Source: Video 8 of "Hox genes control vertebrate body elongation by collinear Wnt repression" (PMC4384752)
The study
The authors electroporate DNA constructs into precursors of the presomitic mesoderm (PSM), in the epiblast of the anterior primitive streak of cultured chicken embryos, and test what posterior Hox genes and Wnt/βcatenin signalling do during body axis elongation.

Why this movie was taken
It compares three electroporated embryos side by side, labelled in the frames. Left: Hoxc11mutH, a mutated Hoxc11 unable to bind DNA (control). Middle: Hoxc11. Right: Hoxc11 plus βcatLEF, a construct that activates the Wnt/βcatenin pathway. Purple is bright-field; green is H2B-Venus, a nuclear fluorescent protein made from the Hox constructs that marks electroporated cells and their descendants. Wide-field time-lapse with a 10× objective, ventral view, anterior up, from stage 6 HH onwards. The printed clock (hours:minutes) runs from 00:00 to 15:48 over 80 frames, about 12 min per frame. Images are merged from several fields and registered to the embryo centre. No scale is given.

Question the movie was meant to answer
How do axis elongation and the distribution of the green cells compare over time between the three conditions?

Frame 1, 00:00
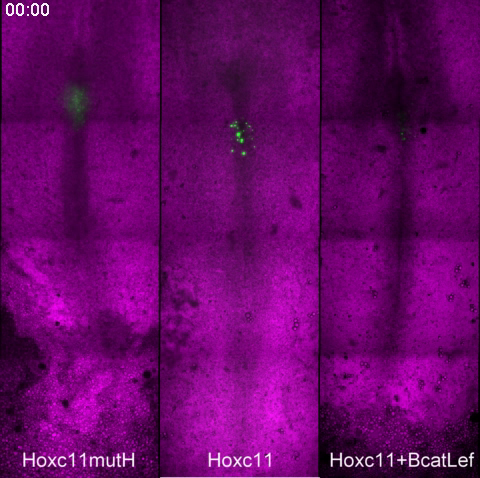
These are three gastrulating chick embryos, seen from the ventral side. In each, the primitive streak forms a dark midline band because cells are crowded and piled up there, and the node lies at its anterior end. Epiblast cells at the streak lose their epithelial character and ingress. Those from the anterior streak, just behind the node, supply the presomitic mesoderm on either side of the midline. As the node and streak regress, this supply and the movement of the new mesoderm lengthen the body axis. In earlier chick work, Hox genes switched on in sequence influenced when precursors ingress (PMC12273642), and Wnt signalling is known to support mesoderm formation. The experiment therefore asks whether early Hoxc11, compared with a version that cannot bind DNA, alters cell supply and elongation, and whether activating the Wnt pathway changes that effect.

The axis has barely begun to extend: streaks are still long, no somites are visible, and H2B-Venus cells sit in a compact midline group, with none spread into lateral mesoderm. Control cells form a diffuse patch, Hoxc11 cells a few bright nuclei, and Hoxc11+βcatLEF cells only faint specks, probably through differences in electroporation efficiency, expression onset or focus. The control patch starts close behind the node, whereas the other two groups start farther back along the streak. Position there matters, because chick streak cells nearest the node are the ones best retained as progenitors (PMC8260230). The pale midline lines ahead of the node in the control and βcatLEF embryos, where axial tissue is already forming, suggest those two may be slightly older.

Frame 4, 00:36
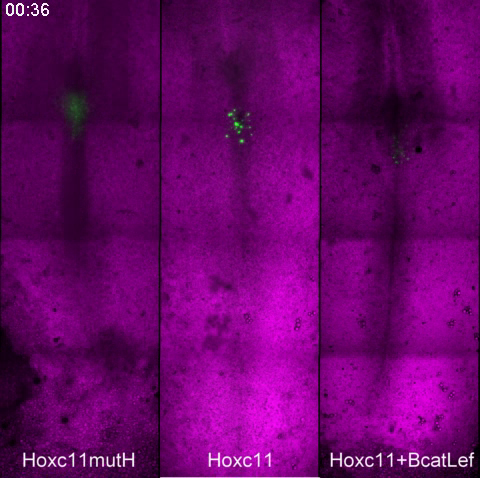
Axis elongation is starting while the labelled precursors stay at the streak. In the control, the H2B-Venus patch shifts slightly posteriorly with the node region and lengthens a little, and tissue farther back moves farther, so the embryo is stretching along its axis. In the Hoxc11+βcatLEF embryo, the node and the marked cells move posteriorly, and the pale midline lines ahead of the node reach further back, consistent with node regression laying down axial tissue. The surrounding tissue moves too, so much of this displacement is shared motion or registration drift.

The Hoxc11 nuclei shift slightly anteriorly as a nearly unchanged cluster, probably through drift rather than migration. A faint line now lies ahead of this node, suggesting that axial tissue is appearing there as well. More βcatLEF nuclei are detectable, probably as H2B-Venus accumulates or comes into focus. No embryo yet shows clear entry of labelled cells into the lateral PSM, so 36 minutes is too early to attribute differences to Hoxc11 or Wnt.

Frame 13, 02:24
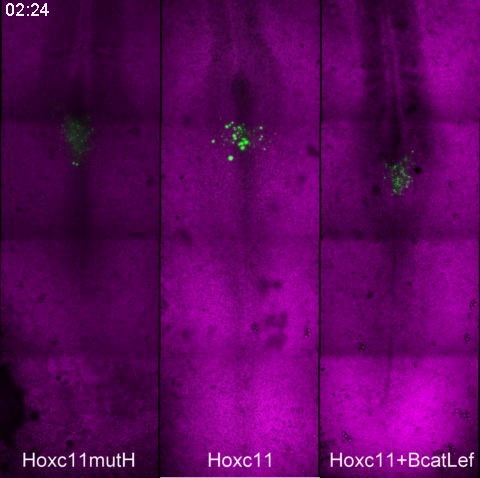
Node regression is now clear in all three embryos, drawing the precursor region posteriorly. In the control, the H2B-Venus patch moves back and the dense streak behind it shortens. The Hoxc11 cluster, which earlier drifted anteriorly, now moves back nearly in step with its node. In Hoxc11+βcatLEF, the pale axial lines reach further posteriorly, although much of the nearby tissue moves too.

Some labelled cells are beginning to leave the midline. This is clearest with Hoxc11, where scattered nuclei appear on both sides from about 01:36, probably ingressed cells entering early mesoderm; wide-field imaging cannot exclude spreading within the epiblast. The control patch and βcatLEF cluster broaden only modestly. More nuclei are visible with Hoxc11 and βcatLEF, probably mainly through H2B-Venus accumulation, perhaps with some division.

Faint transverse bands beside the axis in both the control and βcatLEF embryos are probably the first somite boundaries; none is visible with Hoxc11. This supports an older starting stage for those two, so the greater axial extent of βcatLEF cannot yet be credited to Wnt activation.

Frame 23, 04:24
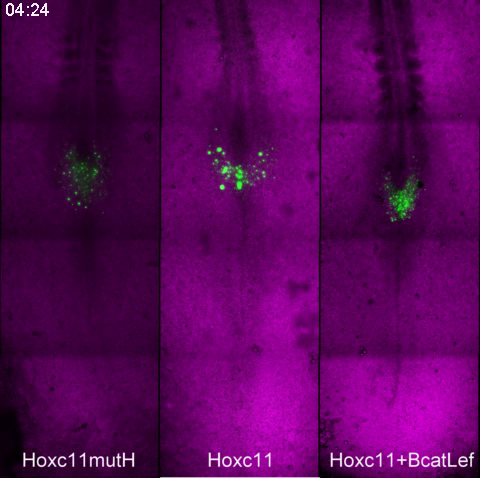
Labelled precursors are now feeding mesoderm on both sides of the midline in all three embryos. As the node regresses, H2B-Venus cells form a V, with its apex at the streak and its arms pointing forward beside the unlabelled axis. This fits cells that have ingressed and been left behind in the early PSM while their source moves posteriorly. The Hoxc11 arms are wide and sparse, with the brightest nuclei still at the midline. The control patch spreads more evenly, and most βcatLEF cells stay packed at the apex with short arms, perhaps because more remain in the precursor zone. Signal rises in the βcatLEF cluster, from reporter build-up and possibly division.

The bands have sharpened into several somite pairs in βcatLEF and about three or four in the control. With Hoxc11, the edges of the anterior axial tissue are at most faintly scalloped, and its flanking dark tissue narrows toward the midline, probably axial convergence or neural folding. All three precursor groups still regress. The whole βcatLEF embryo jumps anteriorly in the registered view at 03:24; allowing for that, its apex keeps pace with the control, while the Hoxc11 apex covers about two-thirds of the control's distance. Its younger stage could explain this, so an elongation defect is not yet evident.

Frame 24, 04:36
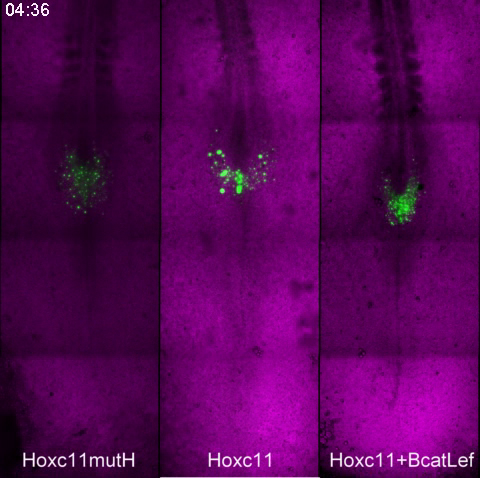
Node regression continues in all three embryos, and the labelled tissue is stretching as it goes. Precursors at the apex of each H2B-Venus V move back slightly more than the cells in the arms, while the formed somites in the control and βcatLEF embryos barely move. The gradient is easiest to follow with Hoxc11: its bright midline nuclei shift most, the nuclei beside them less and the foremost lateral nucleus hardly at all. This supports the earlier reading that ingressed cells are left behind as PSM while their source retreats.

Behind the βcatLEF cluster, the far end of the streak stays almost still, so the remaining streak shortens as the precursors approach it. No new somite boundary is clear, as expected in 12 minutes, since chick somites form roughly every 90. The three groups regress by similar small amounts, so this interval shows no Hoxc11 slowdown or Wnt rescue.

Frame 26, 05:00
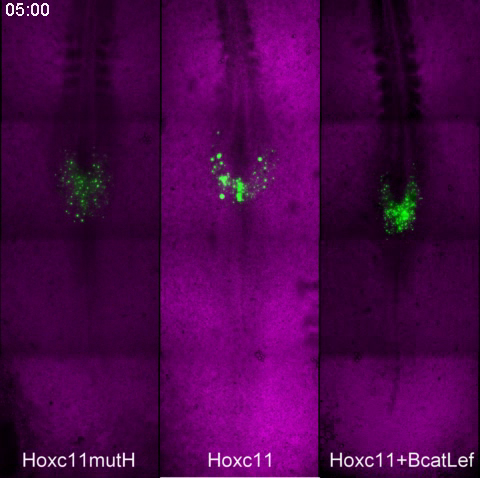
The regressing precursor zones continue to stretch the axis and leave labelled PSM behind. In all three embryos, H2B-Venus cells at the streak move posteriorly more than those at the arm tips, while formed somites stay nearly still. The Hoxc11 midline nuclei clearly retreat, whereas its foremost lateral nucleus barely moves, opening its V further. The βcatLEF arms also lengthen into a clearer U around the unlabelled axis, so Wnt activation has not blocked exit into mesoderm, though most cells remain packed at the apex.

The far end of the βcatLEF streak shifts posteriorly together with the tissue beside it. The precursors move about twice as far, so the remaining streak keeps shortening as they approach its end. Scalloped edges beside the anterior Hoxc11 axis may be its first visible somites, supporting a younger stage rather than failed segmentation. With similar retreat in all three, a Hoxc11 effect on elongation is still not evident.

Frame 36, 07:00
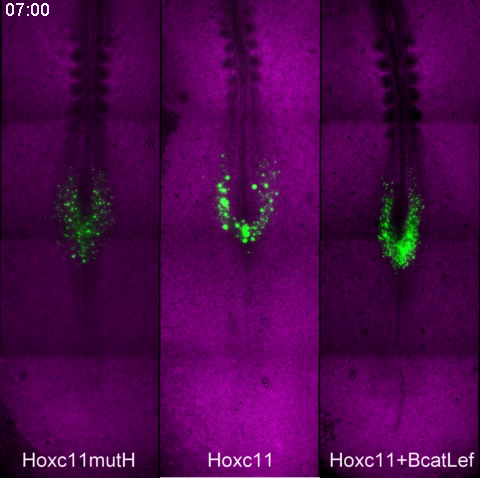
Node regression keeps lengthening all three axes and stretching the labelled PSM. Each H2B-Venus apex retreats well beyond its arm tips, while formed somites shift much less. The Hoxc11 and control precursors travel about the same distance and βcatLEF slightly less, so Hoxc11 shows no slowing and βcatLEF no acceleration yet.

What differs more is how labelled cells are distributed. The Hoxc11 V has opened into a horseshoe: the bright group once just beside the midline now lies in one arm, leaving a small apical cluster. This would fit early exit from the precursor zone, but sparse, uneven labelling could look the same. Control cells still form a longer trail along the streak behind the apex. βcatLEF cells fill both arms while the apex stays dense and bright, so its source is not visibly depleted.

Several clear Hoxc11 somite pairs confirm that segmentation works and was merely later, and the other two embryos have each added about one or two pairs, near the normal pace.

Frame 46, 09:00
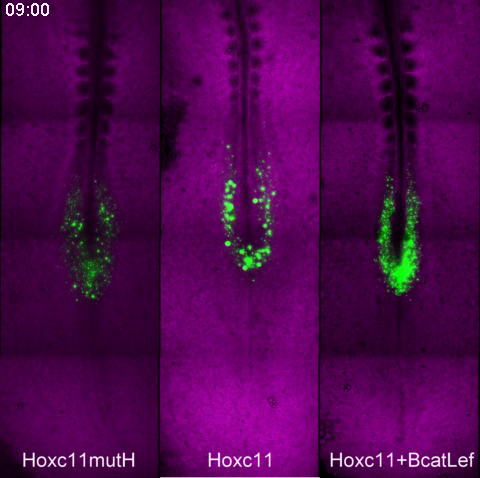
The regressing precursor zones keep laying down PSM, and the H2B-Venus arms lengthen by a similar amount in all three embryos. In the registered view the control apex now retreats somewhat farther than the Hoxc11 or βcatLEF apex, but this is not a lag in elongation. Formed somites slide anteriorly in both the Hoxc11 and βcatLEF embryos while control somites stay put, and measured from its own somites each apex gains almost the same length. The tissue in those two is stretching both ways around the registration point, so there is no Hoxc11 slowing for Wnt activation to rescue here.

With Hoxc11, the arms draw closer to the midline, consistent with PSM convergence. The apical nuclei spread into a loose row, with some joining the base of one arm and a gap opening at the other. This could be continuing exit with little replacement, or a pause in the supply of labelled cells, and labelling remains sparse. Control cells still occupy a broad trail behind the unlabelled axis, and βcatLEF cells keep a dense apex while extending both arms, so neither source looks depleted.

About one further somite pair becomes distinct in each embryo, so segmentation continues in all three.

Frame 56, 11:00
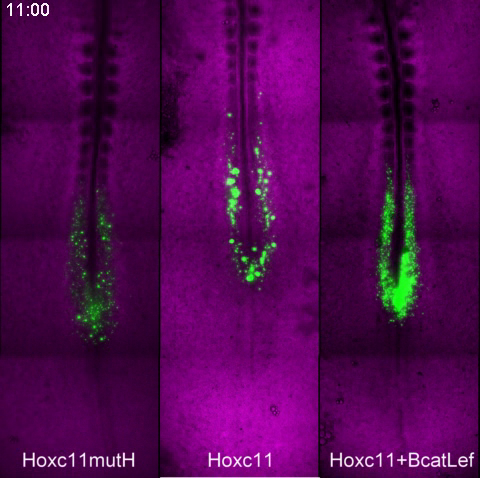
The control precursor zone retreats fastest in the registered view, its H2B-Venus apex moving roughly three times as far as the Hoxc11 apex, with βcatLEF in between. This ranking is what slower elongation with Hoxc11 and partial rescue by Wnt activation would predict, but it does not survive an internal reference. The formed Hoxc11 somites slide anteriorly by more than twice their apex's retreat, carrying the foremost labelled cells with them, and βcatLEF somites slide forward by less. From somite to apex, Hoxc11 lengthens as much as the control, and βcatLEF about a fifth less.

The foremost Hoxc11 cells come to lie just behind the newest somites because boundaries are forming progressively closer to them, while tissue and cells move forward together.

The Hoxc11 source looks increasingly thin. Its apical row draws out into a sparse V, and a gap widens between it and the arms, as expected if labelled cells exit without replacement or if fewer of them are ingressing, though a few nuclei remain at the midline. Control cells still trail broadly at the apex. βcatLEF keeps a dense apex while feeding both arms, with a bright band extending up one side of the axis, either retained precursors or medial PSM. One or two more somite pairs become distinct in the control and about one in the βcatLEF embryo.

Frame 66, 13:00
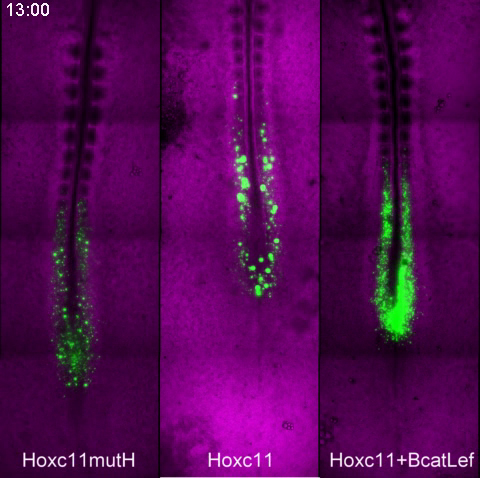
All three precursor zones keep retreating and stretching the PSM behind the newest somites. In the registered view, the control apex again moves back more than three times as far as the Hoxc11 apex, with βcatLEF somewhat ahead of Hoxc11. Over a third of the control's retreat comes in one lurch between 11:24 and 11:48, when the whole embryo shifts back and sideways and its tail end moves farther than its somites; this looks like a shift or stretch of the preparation. Hoxc11 somites slide anteriorly throughout, and βcatLEF somites less so. Measured from somite to apex, the control gains about a third more than Hoxc11 and half more than βcatLEF, partly through the lurch. A mild Hoxc11 lag is therefore possible here, but βcatLEF shows no rescue of it.

The Hoxc11 apex is still a loose handful of nuclei, and the gap up to one arm persists, consistent with poor supply of labelled cells. The nuclei remaining at the midline show that its source is thinned, not exhausted. Control cells form a longer trail through the streak. The βcatLEF apex stays dense with continuous arms, consistent with more precursors being retained, though stronger labelling could contribute.

About one more somite pair appears in control and βcatLEF, and the foremost labelled cells now reach the newest somites, so segmentation is catching up with labelled PSM.

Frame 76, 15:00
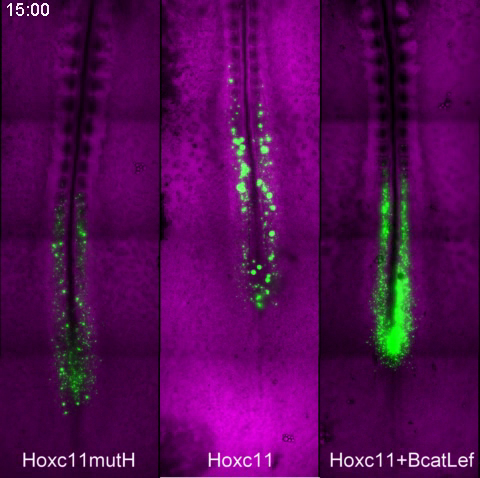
The three axes keep lengthening as their precursor zones retreat and the PSM stretches behind the somites. In the registered view the βcatLEF apex moves back about as far as the control apex, and the Hoxc11 apex about half as far. However, somites slide anteriorly in all three, fastest with Hoxc11 and slowest with βcatLEF. Measured from their own somites, control and Hoxc11 gain nearly the same length and βcatLEF slightly less, so this interval shows neither a Hoxc11 elongation defect nor a Wnt rescue of it.

With Hoxc11, the apical group remains sparse and its hindmost nuclei dim and blur, probably from defocus as the tail end thickens, so cell loss cannot be inferred. Only about a fifth of its H2B-Venus signal lies in the hindmost quarter of the labelled tissue, against more than two-fifths in the control and over a third with βcatLEF. Its arms move slightly closer to the midline, consistent with PSM convergence. The βcatLEF source narrows and lengthens but stays dense, still continuous with both arms, while control cells keep trailing through the streak. About one more somite pair becomes distinct in those two embryos.

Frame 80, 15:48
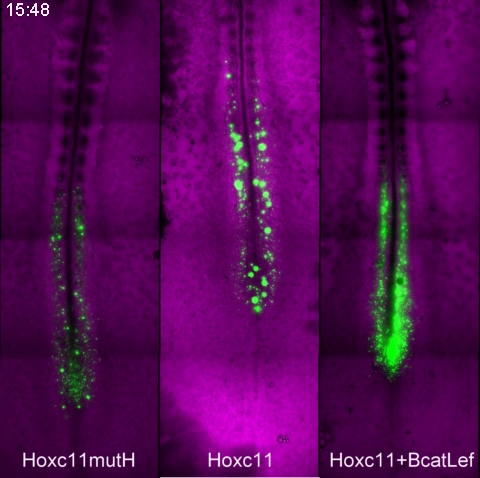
All three axes are still lengthening at the end of the movie, by similar amounts relative to their own anterior tissue. The control apex barely retreats while its somites and arms slide anteriorly; the βcatLEF apex retreats furthest while its arm tips stay almost still; the Hoxc11 embryo stretches both ways. Apex retreat in the registered view thus depends partly on registration, and this interval shows no clear Hoxc11 slowdown.

The hindmost Hoxc11 nuclei are bright again, one of them sharp and the very last still slightly blurred, so their dimming was defocus, not cell loss. They still form a sparse source, while the labelled arms extend alongside formed somites. Many cells may have ingressed early and left few precursors, but reduced later ingression would thin the supply too: in chick, another posterior Hox gene, Hoxa13, delays ingression (PMC12273642). Sparse labelling, younger stage and a starting position farther behind the node than in the control add further uncertainty. βcatLEF cells keep a dense, elongating apex, consistent with precursor retention, and the control source remains broad. Labelled-cell distribution separates the conditions better than elongation, but one embryo each cannot prove rescue.

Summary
Precursors in the anterior streak ingress to supply PSM while node regression carries the remaining source posteriorly, so labelled descendants record when cells left. At 00:00 all three embryos have a compact H2B-Venus group at the streak, close behind the node in the control and farther back in the other two. Labelled cells start leaving the midline by 02:24, most clearly with Hoxc11, and the first somite bands appear in the control and βcatLEF embryos. By 04:24 labelled cells form a V around the unlabelled axis, its apex at the retreating source and its arms in early PSM. By 07:00 Hoxc11 cells form a horseshoe with a small bright apex, whereas control cells keep a broad trail and Hoxc11+βcatLEF cells a dense apex feeding both arms. From 09:00 to 13:00 a gap opens between the sparse Hoxc11 source and its arms, whose front ends come to lie beside the newest somites. Somites form in all three, later with Hoxc11, probably because that embryo started younger. By 15:48 the arms have narrowed toward the midline and lengthened in every embryo, and the sources persist, with Hoxc11's the sparsest.

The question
The movie answers partly. Cell distribution separates the conditions, most clearly late. The share of H2B-Venus signal in the hindmost quarter of the labelled tissue falls with Hoxc11 from about 40% at 09:00 to 21–25% by 15:00–15:48, rises in the control from 28% to 44%, and stays near 37% with βcatLEF. This fits a Hoxc11 source that loses cells or is poorly replenished, and retention with Wnt activation. It cannot tell early exit from reduced later ingression, because wide-field imaging does not separate epiblast from mesoderm, and posterior Hox activity can delay ingression in chick (PMC12273642).

Elongation is less clear. From 00:00 to 15:48 the control apex retreats most, βcatLEF less and Hoxc11 least, as slowing and partial rescue would predict. However, the Hoxc11 embryo slides forward, the βcatLEF embryo jumps forward in one step at 03:24, and the control lurches backward at 11:24–11:48. Measured from formed somites, growth from 07:00 to 15:48 with Hoxc11 is about 96% of the control's and with βcatLEF about 87%, so no rescue of elongation is visible. Much of the Hoxc11 shortfall arises before 04:24, when that embryo was also the youngest. One embryo each, with unequal labelling, stage and starting position, cannot settle it.

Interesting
1. The βcatLEF source becomes asymmetric: by 11:00 a dense band runs up one side of the axis and persists to 15:48. It could be retained precursors, or medial PSM from uneven electroporation. A similar one-sided band appears in the mutated-Hoxd10 control of the companion movie, so the asymmetry does not need Wnt activation. Sections stained for T, Sox2 and Tbx6, plus replicate embryos, would identify the cells.

2. Some Hoxc11 signals look larger than the single nuclei in the control from 00:00, and enlarge as the signal rises. They may be very bright, saturated nuclei, adherent cell clusters, suggesting altered sorting or adhesion, or dying cells. I have low confidence in any one. Shorter exposures and confocal imaging with a membrane marker and cleaved caspase-3 staining would distinguish them.

3. The labelled arms narrow as they lengthen in all three embryos between 07:00 and 15:48, in the control only after 09:00, suggesting that PSM convergence continues whatever the supply of labelled cells. The narrowing is clear, but its cause is not: cells could intercalate, or neighbouring tissues could squeeze or stretch them. Tracking cells relative to labelled matrix, and blocking ROCK or separating the PSM from lateral tissue, would test this.

